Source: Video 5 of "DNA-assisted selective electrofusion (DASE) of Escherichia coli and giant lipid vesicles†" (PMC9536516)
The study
The authors mix giant spheroplasts (E. coli HST08 stripped of outer membrane and cell wall, then enlarged in penicillin G) with synthetic DOPC lipid vesicles. They compare ways of bringing the two together before a DC electric pulse: an AC field, or membrane-anchored DNA constructs.

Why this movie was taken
It is the standard, non-selective electrofusion (NSE) case of a cargo test, with no DNA constructs. An AC field (1.9 MHz, 4 V RMS) first lines objects up in chains; then a DC pulse (50 µs, 600 V/mm) is given. The exact pulse frame is not stated for this movie. Red: FM4-64, spheroplast membrane. Blue: ATTO390-DPPE, vesicle membrane. Green: YOYO-1, loaded inside the vesicles, much brighter when bound to double-stranded DNA. The spheroplast nucleoid is not separately stained. Single-panel spinning-disk confocal, 60× objective, 19 frames about 0.34 s apart, 0 to 6.12 s. Scale bar 10 µm.

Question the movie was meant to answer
What happens to the membranes and the YOYO-1 signal around the pulse, and where?

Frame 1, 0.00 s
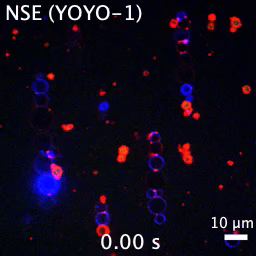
The system pairs two kinds of membrane compartment. Giant spheroplasts are living-cell derivatives: E. coli without outer membrane or wall, so the inner membrane alone encloses cytoplasm, ribosomes and chromosome. DOPC vesicles are protein-free bilayers carrying YOYO-1, a multiply charged dye that normally crosses intact membranes poorly and brightens on binding double-stranded DNA. Hydration repulsion keeps touching bilayers apart; a strong, brief pulse charges the membranes until they porate, and pores at a shared contact can resolve into fusion. The test is whether YOYO-1 then reaches spheroplast DNA, by fusion or by leaking out and entering through pores.

The membranes appear to be in the aligned, pre-pulse state. ATTO390-marked vesicles form parallel pearl chains, as expected when an AC field polarises them and dipoles attract end to end. Only some FM4-64-marked spheroplasts have joined; one presses against a very bright vesicle, and many sit alone or in clusters of their own kind, so partner choice is left to chance. Faint FM4-64 on several vesicles probably reflects dye exchange or membrane debris rather than fusion. Vesicle lumens are dark, fitting unbound YOYO-1. The orange tint in spheroplasts could be slight early YOYO-1 binding or spectral bleed-through, and gives the baseline for any later rise.

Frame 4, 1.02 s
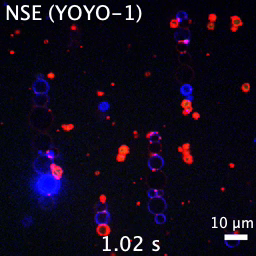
The membranes are still in the aligned state before any visible effect of a pulse. Over this second every vesicle in the chains keeps its partners and its size, and the spheroplasts touching them, including the one against the very bright vesicle and the one capping the short chain, stay separate, with distinct FM4-64 and ATTO390 outlines. Close apposition under the AC field is therefore not enough to merge these bilayers on this timescale, probably because hydration repulsion still holds them apart without a pore to start mixing.

Only the small FM4-64-stained fragments change place appreciably, probably by diffusion and weak flow, while the chained vesicles hold position as dipolar attraction would predict. Several dim vesicles show slightly clearer FM4-64 rims, more likely a small focus change than new dye transfer. Spheroplast interiors show no clear YOYO-1 rise and the lumens stay dark, so the tint seen at the start is a stable baseline, with no detectable leak onto DNA yet.

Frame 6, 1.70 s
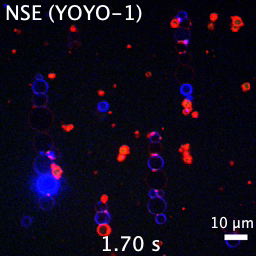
The membranes remain separate and aligned, with no fusion or visible effect of the pulse yet. Every chained vesicle keeps its partners and near-circular outline, and the spheroplasts touching vesicles, including the one capping the short chain, stay intact.

FM4-64-marked specks behave differently depending on where they sit. Those lodged between neighbouring vesicles in the chains hold their place, while many free ones wander or leave the focal plane. The held specks are probably small spheroplasts or membrane fragments trapped where the AC field is concentrated near vesicle poles, though adhesion could also hold them. They would put bacterial membrane right at contacts where a pulse could open pores.

The isolated ATTO390 vesicle and the one beyond the very bright vesicle now show clearer rims, most likely because their equators moved into focus. YOYO-1 shows no sustained rise in spheroplasts, so there is still no evidence of cargo reaching DNA.

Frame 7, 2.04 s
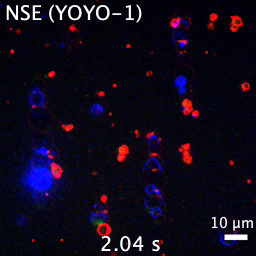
The pulse has probably landed within this frame, and the vesicle membranes are now reorganising. Because FM4-64 outlines stay at the old sites while ATTO390 outlines have moved, the channels were probably recorded in turn, so their separation is motion rather than lipid demixing. Vesicles near the chain ends have moved about 3 to 5.5 µm toward the chain middles, as expected if contacts fuse and merged compartments shorten the row. In the long central chain, one formerly closed vesicle shows a wider arc open toward its large dim neighbour, consistent with a fusion neck expanding. A sideways shift of about 2.5 µm, shared by the isolated vesicle, suggests flow as well.

YOYO-1 brightens abruptly at two sites: strongly where the capping spheroplast meets the short chain's vesicle, and more weakly at the far end of the central chain's last large vesicle. Both point to contact with nucleic acid. At the spheroplast contact, fusion could have opened the route, but paired pores or DNA escaping a ruptured spheroplast could too. Channel timing prevents assigning that signal to either side. Most other spheroplasts show no comparable rise.

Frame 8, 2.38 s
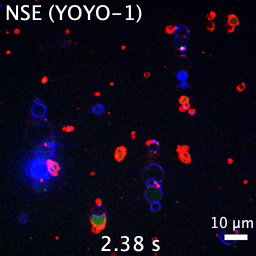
The short chain's capping spheroplast has very probably fused with its vesicle. FM4-64 now runs up the vesicle's flanks, continuous with the spheroplast membrane, and YOYO-1 fills the vesicle side instead of only the contact, so nucleic acid probably spilled through the fusion neck and bound dye in the lumen; RNA may contribute. This makes leakage alone a weaker explanation. A flat ATTO390-marked septum still excludes the signal from the next vesicle.

Vesicles have merged in all three long chains. The central chain's open arc is now one larger round vesicle. The chain holding the very bright vesicle and the one farther along each have two fewer vesicles and an enlarged neighbour, probably through fusion. A pair of touching spheroplasts now appears as one oval, so like has probably fused with like.

YOYO-1 is also faintly raised in several vesicle lumens: the central chain's last large vesicle, at roughly a quarter of the hybrid's brightness, and those flanking the very bright vesicle. A compact YOYO-1 spot appears on an FM4-64-rich contact where a small vesicle was lost. Small spheroplasts or debris trapped at contacts may have supplied this nucleic acid, though leaked fragments entering pores could too. The spheroplast beside the very bright vesicle shows no matching rise, so contact did not guarantee transfer.

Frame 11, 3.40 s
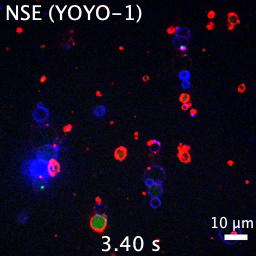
The capping spheroplast and its vesicle have become one rounded hybrid compartment. The spheroplast's pointed bulge was largely absorbed over about a second, while YOYO-1 spread from the vesicle side to fill the whole body and FM4-64 closed into a nearly complete rim. About three quarters of the present YOYO-1 signal was already there a second ago, so transfer and binding were fast and shape relaxation lagged behind. Membrane tension probably drives the rounding, slowed by viscous cytoplasm and DNA or by excess membrane. Lipid flow through the widened neck probably helped mix the membranes, as diffusion alone might be slow over 7 µm, though FM4-64 can also hop between bilayers. The next vesicle stays dark beyond its septum, so nucleic acid and dye remain contained.

The oval spheroplast pair has also rounded, strengthening the case for like-with-like fusion, without a YOYO-1 gain. In the central chain, the faintly YOYO-1-positive lumen holds steady, so its supply of nucleic acid was probably small and is no longer growing or leaking measurably. A YOYO-1 spot beside the very bright vesicle, faint since 2.38 s, brightens about threefold, perhaps on released DNA or by moving into focus, yet the adjoining spheroplast still shows no comparable rise.

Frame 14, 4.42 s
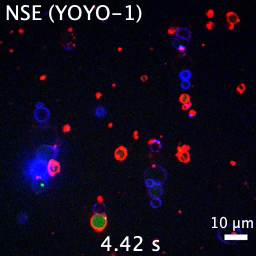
The membranes have settled into a near-steady state about two seconds after the probable pulse, with no new fusion visible. The spheroplast-vesicle hybrid stays round and evenly filled with YOYO-1, at about the same brightness, so mixing and binding are probably close to complete, limited by whichever of dye or accessible nucleic acid ran out first. The neighbouring vesicle remains dark, so the septum between them has stayed sealed or any pores in it have closed.

On the large fused vesicle in the central chain, an FM4-64-marked speck slides from the flank to the pole facing the next vesicle and then stays there. This fits an AC field still acting after the pulse, although diffusion along the membrane could also take it there. The faintly YOYO-1-positive vesicle below remains separate.

The YOYO-1 spot by the very bright vesicle fades and returns, so its earlier brightening may have been focal movement. It now appears within a dim vesicle's outline, possibly as compact trapped DNA. Unfused spheroplasts show no YOYO-1 gain.

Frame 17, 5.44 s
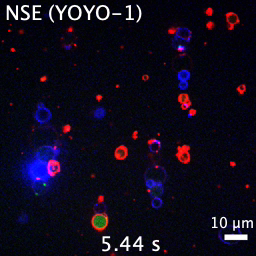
The membranes stay in their post-pulse arrangement, with no further fusion over this second. The hybrid keeps its round shape, nearly complete FM4-64 rim and YOYO-1-filled interior about three seconds after fusion became apparent, so its merged membrane is probably sealed well enough to retain the bound dye and nucleic acid. No compact nucleoid stands out within it. The DNA may have spread as cytoplasmic crowding was diluted, although RNA binding or limited resolution could also give such an even signal. The neighbouring vesicle remains dark.

In the central chain, an FM4-64 speck arrives at the flank of the faintly YOYO-1-positive vesicle and stays for two frames without brightening that lumen: attachment or trapping, with no sign of delivery. Near the very bright vesicle, a second, weak YOYO-1 spot becomes clear at the dim vesicle's edge, perhaps only through focus. The spheroplast touching the very bright vesicle still shows no YOYO-1 gain, consistent with fusion being confined to a brief permeable period around the pulse.

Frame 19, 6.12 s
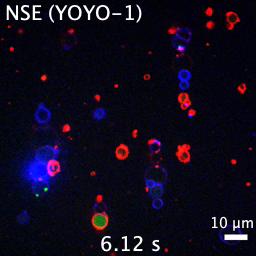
The membranes show no further fusion, so the arrangement reached within about a second and a half of the probable pulse persists to the end. The spheroplast-vesicle hybrid keeps its FM4-64 rim and evenly spread YOYO-1 at unchanged mean brightness, and its vesicle neighbour stays dark. Its imaged diameter has fallen by about 5% since 4 s, which may be focus or slight volume loss. Over these few seconds the hybrid therefore largely holds its contents, though the movie is too short to test lasting stability or cell function.

Both YOYO-1 spots by the very bright vesicle now stay bright over consecutive frames, making the weaker one more than flicker. One moves about 2 µm while the other barely shifts, so they are probably separate compact pieces of nucleic acid, one freer than the other. Whether they lie inside the dim vesicle or on its surface is unresolved. The spot at the FM4-64-rich contact in another chain, present since 2.38 s, has stayed in place, as expected for trapped material.

The adjoining spheroplast still shows no YOYO-1 gain. Strong, whole-compartment signal is thus confined to the one clear hybrid, while like-with-like fusions and unfused contacts show the cost of leaving pairing to chance.

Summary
Giant spheroplasts enclose cytoplasm and nucleic acid within the inner membrane; DOPC vesicles supply lipid and YOYO-1. An AC field chains polarised compartments, but whether a spheroplast meets a vesicle is left to chance. From 0 to 1.70 s, touching membranes stayed separate and YOYO-1 showed no sustained rise, so apposition alone did not merge them on this timescale.

The pulse probably landed between 1.70 and 2.04 s. At 2.04 s vesicle chains shortened and YOYO-1 brightened at a spheroplast-vesicle contact and, more weakly, in the central chain. By 2.38 s FM4-64 was continuous around the spheroplast-vesicle pair and YOYO-1 filled the former vesicle side. By 3.40 s the pair was one round hybrid, filled throughout. Vesicles merged in the central chain and probably in both other long chains, and two spheroplasts very probably merged, so fusion was non-selective. Several vesicle lumens gained only faint YOYO-1. No new fusion appeared after 2.38 s, only rounding, consistent with membranes resealing after a brief period of poration.

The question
The membranes stayed distinct before the probable pulse; afterwards, some contacts fused. Strong, whole-compartment YOYO-1 appeared in one hybrid, starting at its contact (2.04 s), filling the vesicle side (2.38 s), then the whole body (3.40 s). It persisted to 6.12 s while the adjoining vesicle stayed dark. The other signals were faint lumens, in the central chain (from 2.04 s, steady at roughly a quarter of the hybrid's brightness) and flanking the very bright vesicle, and compact spots: two beside that vesicle and one fixed at an FM4-64-rich contact in another chain.

The movie answers this partly. Location and outcome are clear, and the joined membrane plus shared lumen favour fusion over leakage for the hybrid; the fainter signals could have either origin. Companion recordings of DNA-tethered samples also first rearrange at 2.04 s, which supports the pulse timing. The exact pulse time, the first pore and the binding partner (DNA or RNA) are not resolved, and one clear hybrid gives no efficiency.

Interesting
1. The hybrid's rim shows FM4-64 but little ATTO390, although its parent vesicle was clearly marked. Dilution, energy transfer to FM4-64 or YOYO-1, or lipid loss could explain this. The dimming is fairly certain, its cause is not. Test: acceptor bleaching, lifetime imaging, or a spectrally distant lipid dye.

2. YOYO-1 is even in the hybrid but compact in the spots by the very bright vesicle and at the FM4-64-rich contact. Nucleic acid may disperse after cytoplasmic dilution in one case and stay condensed in the others. Low confidence, because RNA binding or dye excess could mimic dispersal. Test: a tagged nucleoid protein, with DNase or RNase loaded in vesicles.

3. After the pulse, vesicles at the end of one chain drew away from the spheroplast cluster beneath them, opening a gap of about 2.5 µm that later narrowed to 1 to 1.5 µm. The same chain lost two vesicles, so vesicle-vesicle fusion may shorten chains and pull apart contacts that had not fused, while AC attraction slowly closes the gap. Moderate confidence, since flow or electrical forces could contribute. Test: compare isolated pairs with chains using faster simultaneous imaging, with and without a DNA tether.

